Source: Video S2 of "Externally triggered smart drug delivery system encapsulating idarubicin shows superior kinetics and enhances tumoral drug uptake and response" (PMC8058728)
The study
The authors load anthracycline drugs, doxorubicin (DXR) or idarubicin (IDA), into thermosensitive liposomes ("smart drug delivery systems", SDDS) designed to release their content at about 42 °C, and compare drug release, tissue distribution and uptake in tumours under local heating.

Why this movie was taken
It is the doxorubicin half of a pair; the other video shows IDA-SDDS. A living C57BL/6 mouse expressing eNOS-Tag-GFP in endothelial cells (vessels green) carries a B16BL6 melanoma in a dorsal skinfold window chamber. DXR-SDDS (18 µmol/kg) was injected intravenously. Red is doxorubicin's own fluorescence. Single panel, confocal, 10x objective. A coil heats the chamber: about 10 min to reach 42 °C, 1 h at 42 °C, then cooling to 37 °C for 30 min; printed labels mark heating stages. Images were captured every 10 s; the interval between movie frames is not stated. No clock or scale bar is visible in the first and last frames.

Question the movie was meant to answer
Where is doxorubicin fluorescence relative to the vessels, and does its location or intensity change during heating and cooling?

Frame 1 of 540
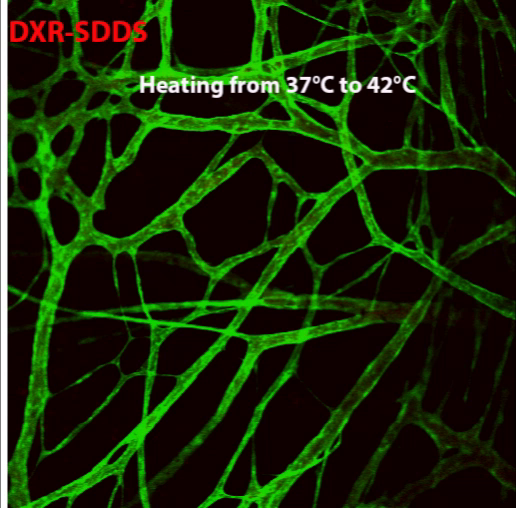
This is the blood supply of a living melanoma, where endothelial cells carrying eNOS-GFP outline a branching network: long, fairly straight vessels, fine capillary-sized connections, and a tight mesh of small loops that probably reflects angiogenic remodelling. Tumour cells and stroma should fill the unlabelled spaces between vessels and depend on what crosses the endothelium.

Liposomes circulate in the plasma and, at roughly 100 nm in typical formulations, cross vessel walls far more slowly than free drug. Doxorubicin packed inside them is known to self-quench, so it fluoresces weakly until released. Near 42 °C the lipid bilayer reaches its melting transition and becomes leaky; freed doxorubicin can then diffuse through endothelium into tissue, enter cells and bind DNA in nuclei. The experiment asks whether heat triggers that sequence, how far the drug travels, and whether it stays after cooling.

At the start of heating, the drug appears to be mostly still encapsulated and confined to blood: only a faint doxorubicin signal tints the lumens of wider vessels, while the spaces between vessels are essentially dark, with no labelled nuclei. Some of that tint could be background or GFP bleed-through, and dark tissue does not exclude small amounts of drug. The vessel outlines look continuous, giving a baseline for judging later leakage.

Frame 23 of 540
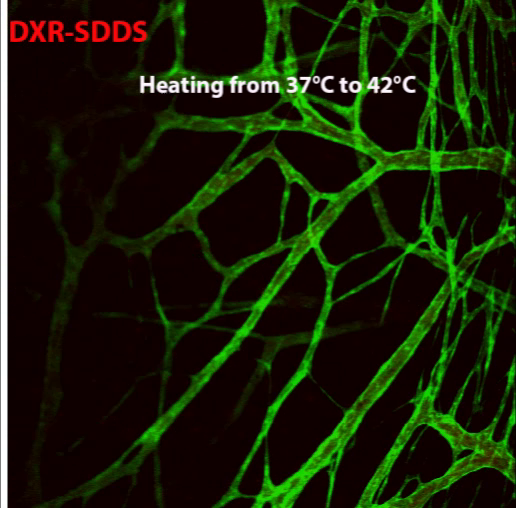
The liposomes still appear to hold most of their doxorubicin during this part of the warm-up: drug fluorescence remains a faint tint inside the wider vessels, and the tissue between them stays as dark as at the start, with no labelled nuclei. This fits a bilayer still below its melting transition, although the tissue temperature at this moment is not shown.

The tumour bed rocks through the focal plane several times, with small tilts in the first half and the largest at the end. There the looped mesh and neighbouring trunk first sharpen for a frame, then nearly vanish while vessels on the opposite side sharpen and new fine branches appear. Endothelium cannot be lost or grown that fast, so the tissue has moved rather than the network changed. Breathing, animal movement, warming of the chamber or refocusing could each cause this. The clearer lumen tint in newly focused vessels therefore cannot be read as drug release. Vessels that stay in focus keep their outlines and show no obvious heat-induced dilation.

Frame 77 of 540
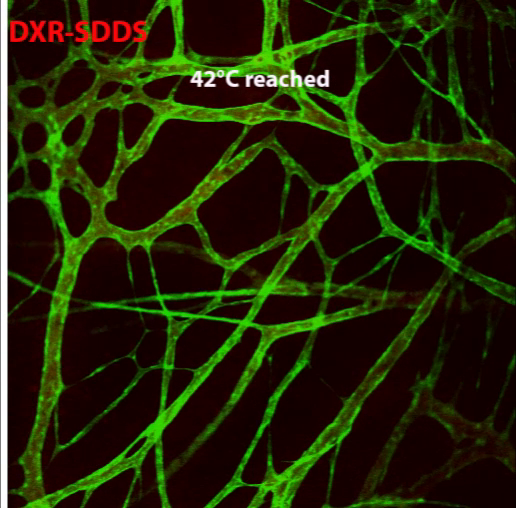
Doxorubicin has probably begun to leave its liposomes before the chamber is announced to be at 42 °C. Drug fluorescence inside the wider vessels starts climbing midway through the warm-up and roughly doubles by the end of this interval. A faint, diffuse haze follows it into the tissue roughly ten movie frames later, still before the 42 °C label, and keeps deepening. Blood first and tissue second is the order expected for release inside vessels. Relief of self-quenching would explain the brighter lumens without any more drug arriving, and small freed molecules crossing the endothelium would explain the haze. Comparable doxorubicin liposomes release slightly at 39 °C and massively at 42 °C [PMC4628091], so an early start is plausible. The haze is still weak, however, and out-of-focus light from brighter blood could contribute.

No nuclei stand out yet, so the movie does not show cellular uptake or DNA binding. The vessel walls remain continuous, with no local plume to suggest rupture.

The looped mesh and its trunk return with the same architecture while vessels on the opposite side dim, supporting the earlier reading that tissue moved through focus rather than losing endothelium.

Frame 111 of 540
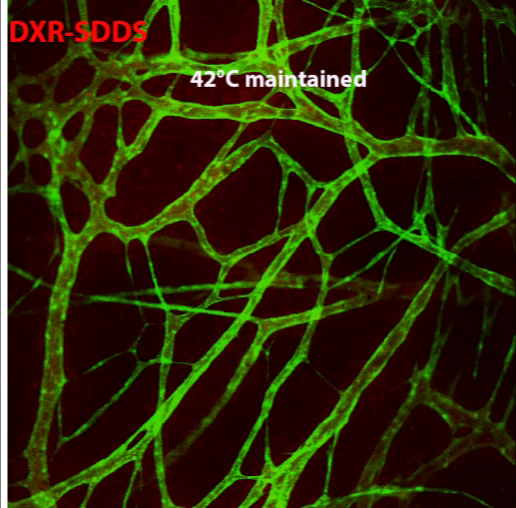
Freed doxorubicin is probably now accumulating outside the vessels. As the label changes from 42 °C reached to maintained, the tissue signal above its starting level roughly doubles, most clearly in the broad spaces among the upper and central vessels. The lumens, including the trunk crossing toward the upper right, brighten only a little more or level off, and they remain clearly brighter than the tissue. Tissue rising while blood nearly plateaus makes out-of-focus blood light a less likely source of the haze. The likely process is steady diffusion down a concentration gradient: liposomes arriving in the blood keep releasing drug, and some of it crosses the endothelium.

The haze has become faintly mottled, with tiny, dim specks. These could be the first cells concentrating drug, but they are close to noise and cannot yet be called nuclei.

The GFP-labelled walls stay continuous and similar in calibre, and no plume marks a rupture, so passage across intact-looking endothelium fits better than gross leakage. Slight tissue drift and focus change explain the dimmer looped mesh.

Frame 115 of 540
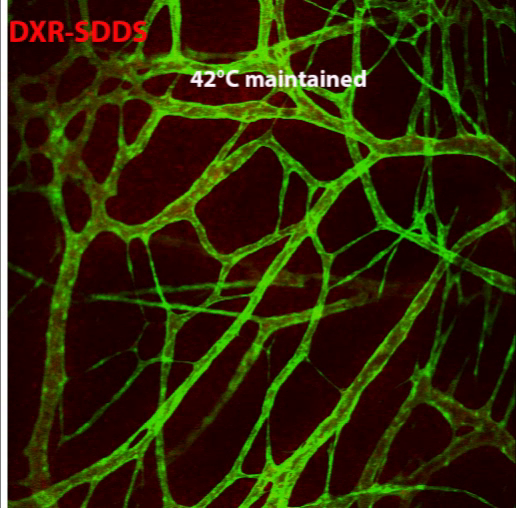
The melanoma keeps taking up doxorubicin at 42 °C, but over so few frames the gain is barely visible. Extravascular signal creeps up at the same slow pace as before, and a small part of the step may come from a change of focus. Doxorubicin still fills the wider lumens more strongly than the dim, faintly mottled tissue between them, with no distinct nuclei.

The looped mesh and its trunk fade for two frames and then recover most of their GFP, while vessels on the opposite side sharpen. Endothelium could not be lost and rebuilt that fast, so the tissue most likely tilted through the focal plane, perhaps with a breath or muscle twitch, and settled in a slightly different position. The haze in the large central space persists while the adjoining mesh dims, which weakly supports drug lying in the tissue itself. After recovery, the vessels show the same branching and calibre, with no sign of collapse, dilation or rupture.

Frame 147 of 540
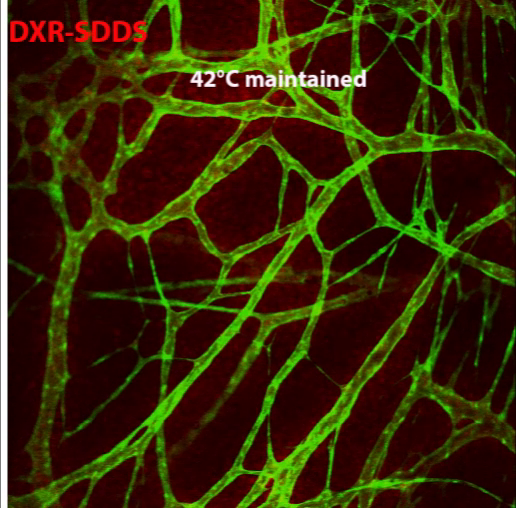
Doxorubicin continues to build up in the melanoma tissue while 42 °C is maintained, and the difference between blood and tissue is shrinking. Signal between vessels, above its starting level, rises by nearly half without a sudden step. It now also tints spaces on the right side that were nearly black, although the broad upper and central spaces remain strongest. Over the same frames the lumens stay roughly level: the long branch and left-hand trunk fade slightly, while the upper-right trunk does not. Blood is still brighter than tissue, but tissue rising beside level lumens argues further against blurred blood light as its main source.

Within the larger spaces the haze is strongest close to the vessels and weaker in the middle, as expected for drug spreading outward from the walls, though blur from the vessels may add to this. Freed drug is probably crossing the endothelium and being retained by cells.

The haze is grainier, with dim specks that may be cells beginning to concentrate drug, but distinct nuclei are still not resolved. The GFP-labelled walls remain continuous with little change in calibre, so there is still no sign of rupture.

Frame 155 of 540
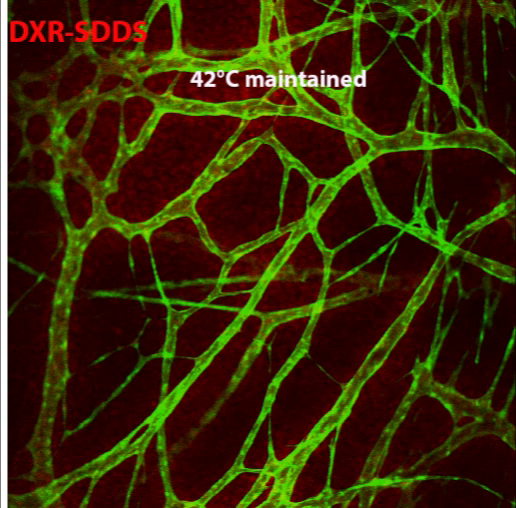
The melanoma keeps its extravascular doxorubicin at about the same level during this short stretch at 42 °C, and the tissue holding it looks slightly more cellular. In the large avascular space beside the looped mesh, the haze now resolves a little better into closely packed, rounded specks of roughly cell size. Cells there are probably concentrating freed drug, perhaps in nuclei where it binds DNA. However, part of the gain could come from sharper focus, and there is no nuclear marker to confirm it.

The mesh and left-hand trunk dim and recover again, another shift of tissue through the focal plane. During the recovery, doxorubicin signal briefly rises over these vessels and nearby tissue while the endothelial GFP is still weak, then falls back. Because it does not persist, it is more likely a momentary mismatch in focus between the two signals than a burst of release or leakage. Vessel walls return with the same branching and calibre.

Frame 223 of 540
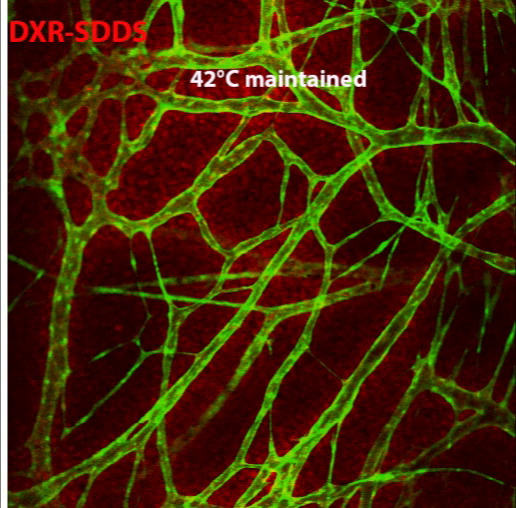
The melanoma's blood-to-tissue balance turns over in this interval: tissue outside several vessels becomes brighter with doxorubicin than their lumens. While 42 °C is maintained, extravascular signal above its starting level rises by about 40%. The upper-right trunk, whose lumen fades, turns into a darker stripe between brighter flanks, and the long branch beside the mesh follows. The left-hand trunk still looks slightly brighter than its surroundings. Tissue is therefore holding drug while some blood signal falls, as expected if binding acts as a sink.

Cells are now probably concentrating the drug, because the haze resolves into many rounded specks of roughly nuclear size. Focus near the mesh stays nearly steady, so sharpening alone is a poor explanation. DNA binding in nuclei would fit, but acidic organelles can also trap doxorubicin, and nothing here marks nuclei. Bright points also appear along the walls of the long branch and neighbouring vessels, where endothelial cells or pericytes would meet escaping drug first.

Uptake remains uneven. Signal is strongest next to vessel walls and falls toward the middle of the broad spaces, a gradient known for doxorubicin in other tumours [PMC2770566]. Right-hand spaces brighten but stay much darker. Vessel walls remain continuous, without local plumes.

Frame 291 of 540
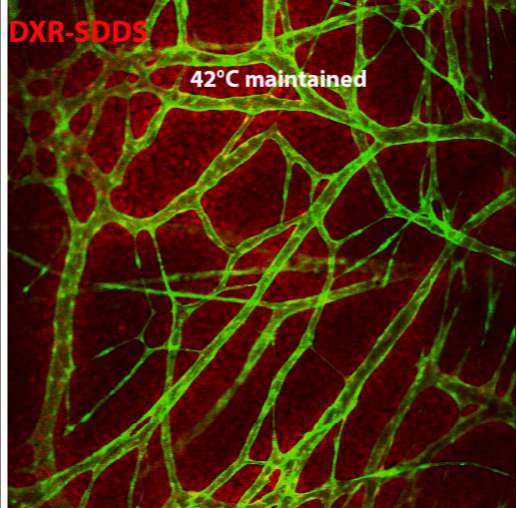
The melanoma bed keeps gaining doxorubicin at 42 °C, but at less than half the earlier rate. Signal between the vessels rises modestly and without a step, mostly in the upper and central tissue. It is brightest in cuffs hugging the vessels and clearly weaker in the middle of the broad spaces. The rounded specks stand out a little more. The lumens no longer fade: the upper-right trunk was already dark inside and changes little, while over the long branch and left-hand trunk the signal even creeps up, perhaps from drug-holding cells in or over the wall. Cells are probably still taking up and binding drug, more slowly than before.

Doxorubicin's charged amine is known to slow its passage through membranes, which could limit uptake. Binding to DNA can also quench its fluorescence, so brightness may understate the nuclear drug. The specks could be tumour or stromal cells; no label separates them.

The dark space below the upper-right trunk hardly gains at all, so distribution has not evened out. The whole vessel network shifts slightly sideways late in the interval, but the vessels keep their branching, calibre and continuous walls, with no plume.

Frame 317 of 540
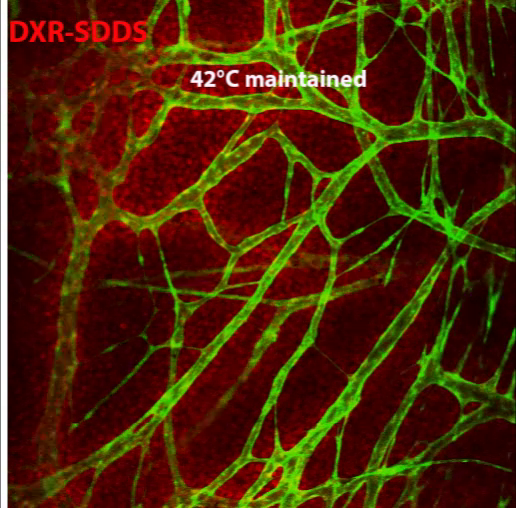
The melanoma gains only a little more doxorubicin in this stretch at 42 °C: signal between vessels rises by about 5%, and the right-hand spaces still lag. The right-hand and upper-right lumens are darker than the tissue beside them. Over the long branch and left-hand trunk, however, drug signal is still close to tissue level, so blood there has not visibly emptied, or drug-holding cells above and in the wall hide the lumen. Uptake and loss may be near balance, or the remaining supply from blood may be small.

Only at the end does the tissue tilt through focus again: GFP fades in the looped mesh, left-hand trunk and deep crossing vessels, while right-hand vessels sharpen, so endothelium has not been lost. Around the dimmed mesh and in the large space beside it, doxorubicin stays as bright or slightly brighter, with coarser specks. Drug-holding cells therefore probably extend through some depth of tissue rather than lying in one plane with the vessels. The slight brightening comes with the tilt, so it is not evidence of fresh release. Vessel walls that remain in focus are continuous, with no plume.

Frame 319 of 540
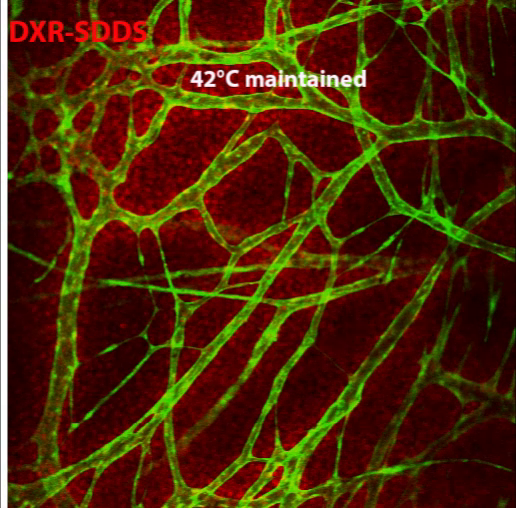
The melanoma's doxorubicin distribution stays essentially unchanged at 42 °C while the tissue tilts back through focus. Over two frames, endothelial GFP returns in the looped mesh, left-hand trunk and deep crossing vessels as the right-hand vessels dim. The same branches reappear at the same calibre, far too quickly for vessel regrowth, so the network was intact throughout.

With the mesh sharp again, drug signal fills its small loops and the large space beside them, up to the outer edges of the vessels. It also continues across the mesh, left-hand trunk and long branch at nearly tissue level, so lumen and drug-holding wall or overlying cells cannot be told apart there; only the right-hand lumens are clearly darker than their surroundings. The tissue pattern is what released drug that has crossed the endothelium and is held by nearby cells should give, though single nuclei still cannot be identified. The slight brightening around the mesh eases as focus returns, supporting the view that it was not fresh release. Right-hand spaces remain darker; since this holds at both tilts, a small focus difference alone is unlikely to explain it, leaving uneven delivery or a larger depth difference.

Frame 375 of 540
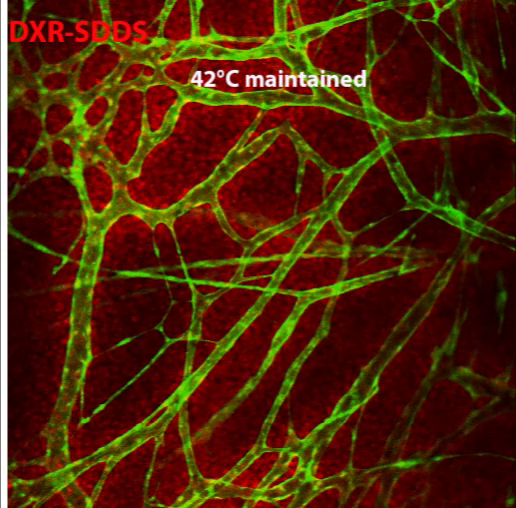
The long branch beside the mesh now shows up as a dark channel between brighter, drug-holding tissue, while overall build-up in the melanoma stays slow at 42 °C. Its lumen loses about a quarter of its signal, and the long diagonal vessel darkens too. The tissue gains a few percent more. Falling plasma drug would produce this, but the endothelial GFP also changes from a filled band to two separate walls, so the focal plane has probably moved into the middle of these vessels and excluded bright cells above them. Both causes may act.

Points of drug signal along the GFP-labelled walls, already present on the long branch, now also stand out along the mesh, the left-hand trunk and their connecting branch. These could be endothelial cells or closely applied pericytes, the first cells that escaping drug meets. In the same melanoma model, others saw doxorubicin from heated liposomes enter endothelial cells and tumour cells around vessels [PMC4628091]. Here neither cell type nor nuclear location can be settled.

Signal remains brightest just outside the vessels, whereas the space crossed by the finest branches stays dim. Uptake near the source could create such a gradient, although depth may contribute. From mid-interval the tissue tilts and slides sideways, and right-hand vessels dim, so the sharper specks deserve caution. Walls stay continuous, without plumes.

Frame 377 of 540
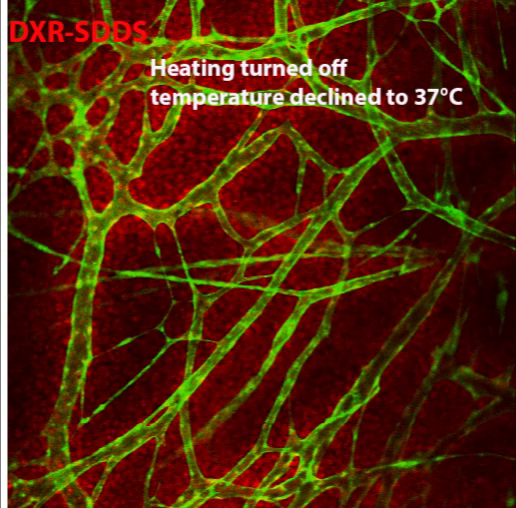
The melanoma has just lost its heat source, but its doxorubicin stays where it was. As the label switches to heating off, specks between the vessels, points along the walls of the looped mesh and left-hand trunk, and the weak lumen tint all look the same, and right-hand spaces remain darker. The tissue has probably barely begun to cool, so this is effectively the end-of-heating distribution.

As the blood cools below the melting transition, liposome bilayers should re-solidify and largely stop releasing drug. With little new supply, the cooling phase tests retention: drug bound to DNA or trapped in organelles should persist, whereas free interstitial drug could wash back into blood or continue moving into cells.

The vessels keep their branching and calibre, with no immediate constriction or leak, so any later change in tissue signal can be judged against an intact network.

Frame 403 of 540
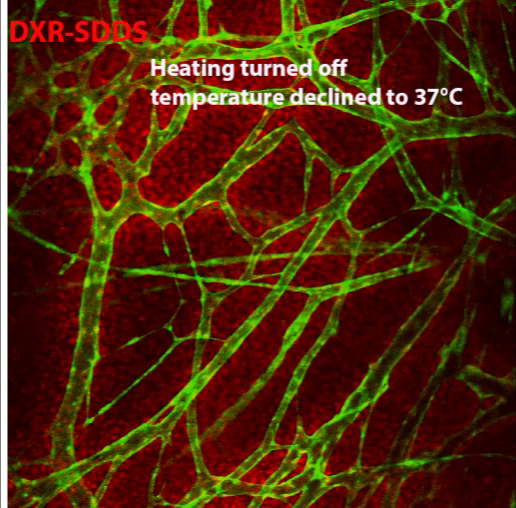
The melanoma keeps most of its tissue doxorubicin as it cools, while the blood loses signal. Within about 25 movie frames of switching off, drug fluorescence falls by about a tenth to a fifth in the upper-right trunk, the diagonal vessel, the long branch and the left-hand trunk together. The tissue signal peaks just after heating stops and then slips by only a few percent. In these vessels the contrast between GFP-labelled wall and lumen hardly changes, so focus is a weaker explanation than a real drop of fluorescent drug in plasma. That is what should follow if cooled bilayers stop releasing: freed drug washes out, and newly arriving drug stays encapsulated and quenched.

The rounded specks in the mesh loops and the large space beside them persist and look slightly crisper. Nuclear DNA binding could explain such retention, as could trapping in acidic organelles, but the short time cooled and unknown tissue temperature limit the test.

Points of drug signal along the walls of the looped mesh and left-hand trunk also remain, supporting uptake by endothelial cells or pericytes, although focus still shifts at the end as the mesh's GFP dims. Spaces around the finest branches and on the right remain darker, so cooling has not evened out the distribution. The vessels keep their branching, with no constriction.

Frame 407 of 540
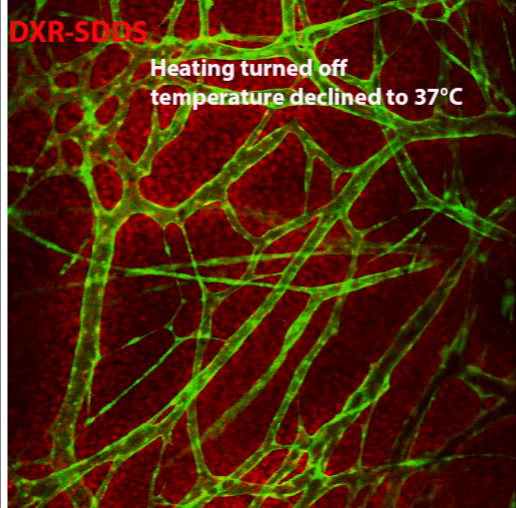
The melanoma still retains its extravascular doxorubicin during cooling, with no measurable washout or new uptake over these few frames. The specks in the mesh loops and the large space beside them keep the same pattern and similar brightness, lumens stay weakly tinted, and the spaces around the finest branches and on the right remain darker. This is consistent with drug bound or trapped in cells, but the interval is too short to rule out slow loss.

The tissue makes another brief excursion through focus: right-hand vessels dim while the looped mesh sharpens, then both largely return with the same branching and calibre. Points of drug signal along the mesh walls persist while the mesh's GFP is stronger, so they do not depend on the mesh being dim. That modestly supports real drug accumulation in endothelial cells or pericytes, although overlap with tissue just above or below the wall remains possible.

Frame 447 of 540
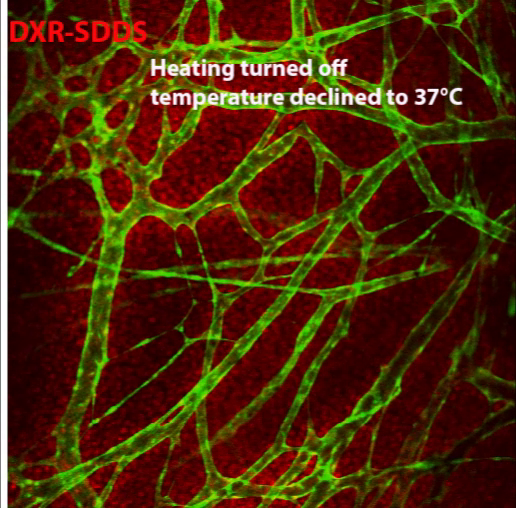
The melanoma still holds most of its extravascular doxorubicin about 70 movie frames after the heating-off label appeared, while its vessels keep emptying. The lumens of the upper-right trunk, the diagonal vessel, the long branch and, least, the left-hand trunk fade further and now read as dark channels through brighter tissue. Fluorescent drug is therefore not building up again in blood, as expected once release has stopped, although some of the gain in darkness may come from focus moving deeper into the vessels.

The specks in the mesh loops and the large space beside them keep their pattern. Tissue signal sinks by only two or three percent, and no new haze spreads into the darker spaces on the right or around the finest branches. Freely diffusing drug should have washed back into perfused vessels faster than this, which strengthens the case for bound or trapped drug, although slow loss balanced by slow uptake would look similar.

The tissue drifts sideways slowly throughout, carrying the wall-associated points with it, so those points do not depend on one position. Whether they lie in endothelial cells or pericytes remains open. The vessels keep their branching, with no cooling-induced constriction or leak.

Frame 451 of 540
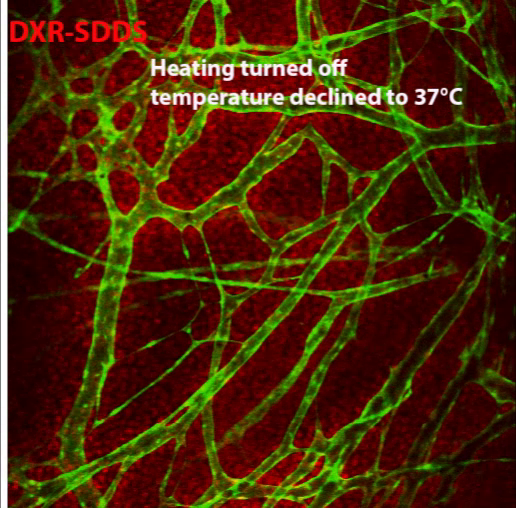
The melanoma continues to retain its extravascular doxorubicin as it cools, with no measurable washout, new release or uptake over these few frames. The tissue slides abruptly sideways, carrying vessels and drug-bearing tissue together, as expected if most of the drug is held by cells that move with the tissue. That co-movement cannot, however, separate binding from free drug in interstitial fluid.

The specks in the mesh loops and the large space beside them blur only during the slide and are as distinct afterwards as before. Points along the mesh walls and in the neighbouring arching vessel are also still visible, though this does not show which cells hold them.

The upper-right trunk becomes darker inside during the slide, and the other wide lumens slightly so. This comes with the movement and with a clearer separation of the GFP-labelled walls, so it is probably mostly a change of focal plane rather than sudden loss of drug from blood. Spaces around the finest branches and on the right remain darker. The displaced vessels keep their branching, so the drug pattern persists around an intact network.

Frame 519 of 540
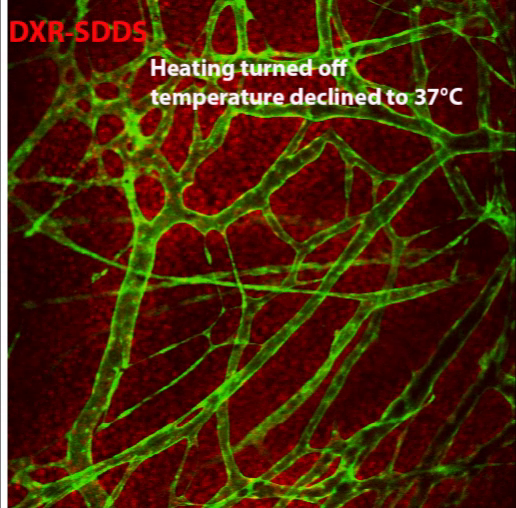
The melanoma is holding most of its released doxorubicin through the cooling phase, about 140 movie frames after the heating-off label appeared. That is probably over 20 minutes if each frame is one 10 s capture, which the stage lengths roughly fit. Tissue signal sinks slowly, by about 5% over this interval and roughly an eighth since its peak near heating-off. Slow washout could cause this, but so could bleaching or drift toward dimmer tissue. The specks in the mesh loops and the large space beside them keep their pattern.

The wide lumens have largely stopped fading and stay clearly darker than the tissue around them, so the remaining gradient runs from tissue toward blood. Drug that was free should have drained quickly along it; binding to DNA or trapping in organelles is therefore a stronger explanation for what stays.

Points along the walls of the mesh and the arching vessel persist while the tissue drifts slowly in one direction with little change of focus. This supports drug held in endothelial cells or pericytes, but closely overlying tumour cells would move with the vessel too.

The spaces around the finest branches and on the right stay darker, so retained drug has not redistributed strongly. The vessels keep their branching and continuous walls.

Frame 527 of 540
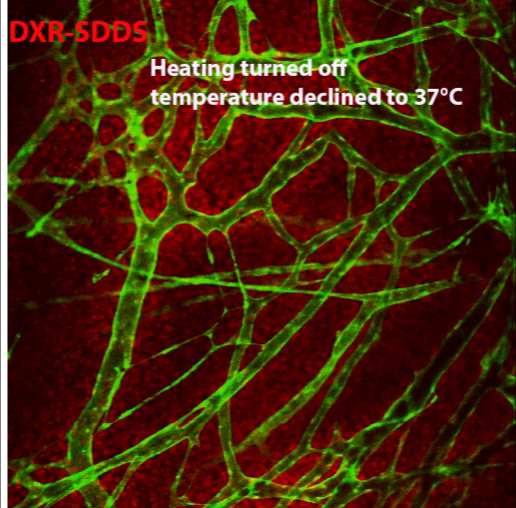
The melanoma keeps its released doxorubicin where it was, with no measurable washout, renewed release or further uptake over these few cooling frames. The specks in the mesh loops and the large space beside them keep their pattern and brightness, lumens stay weakly tinted, and the spaces around the finest branches and on the right remain darker. This fits drug bound to DNA or trapped in organelles, but the interval is too short to test retention further.

Points of drug signal along the walls of the mesh and arching vessel also persist as the tissue slides slightly sideways, with vessels and drug-bearing tissue moving together. They remain compatible with endothelial cells, pericytes or tumour cells pressed against the wall. The vessels keep their branching, calibre and continuous walls, so there is still no visible delayed heat damage such as collapse or rupture, although GFP outlines alone do not show whether blood is flowing.

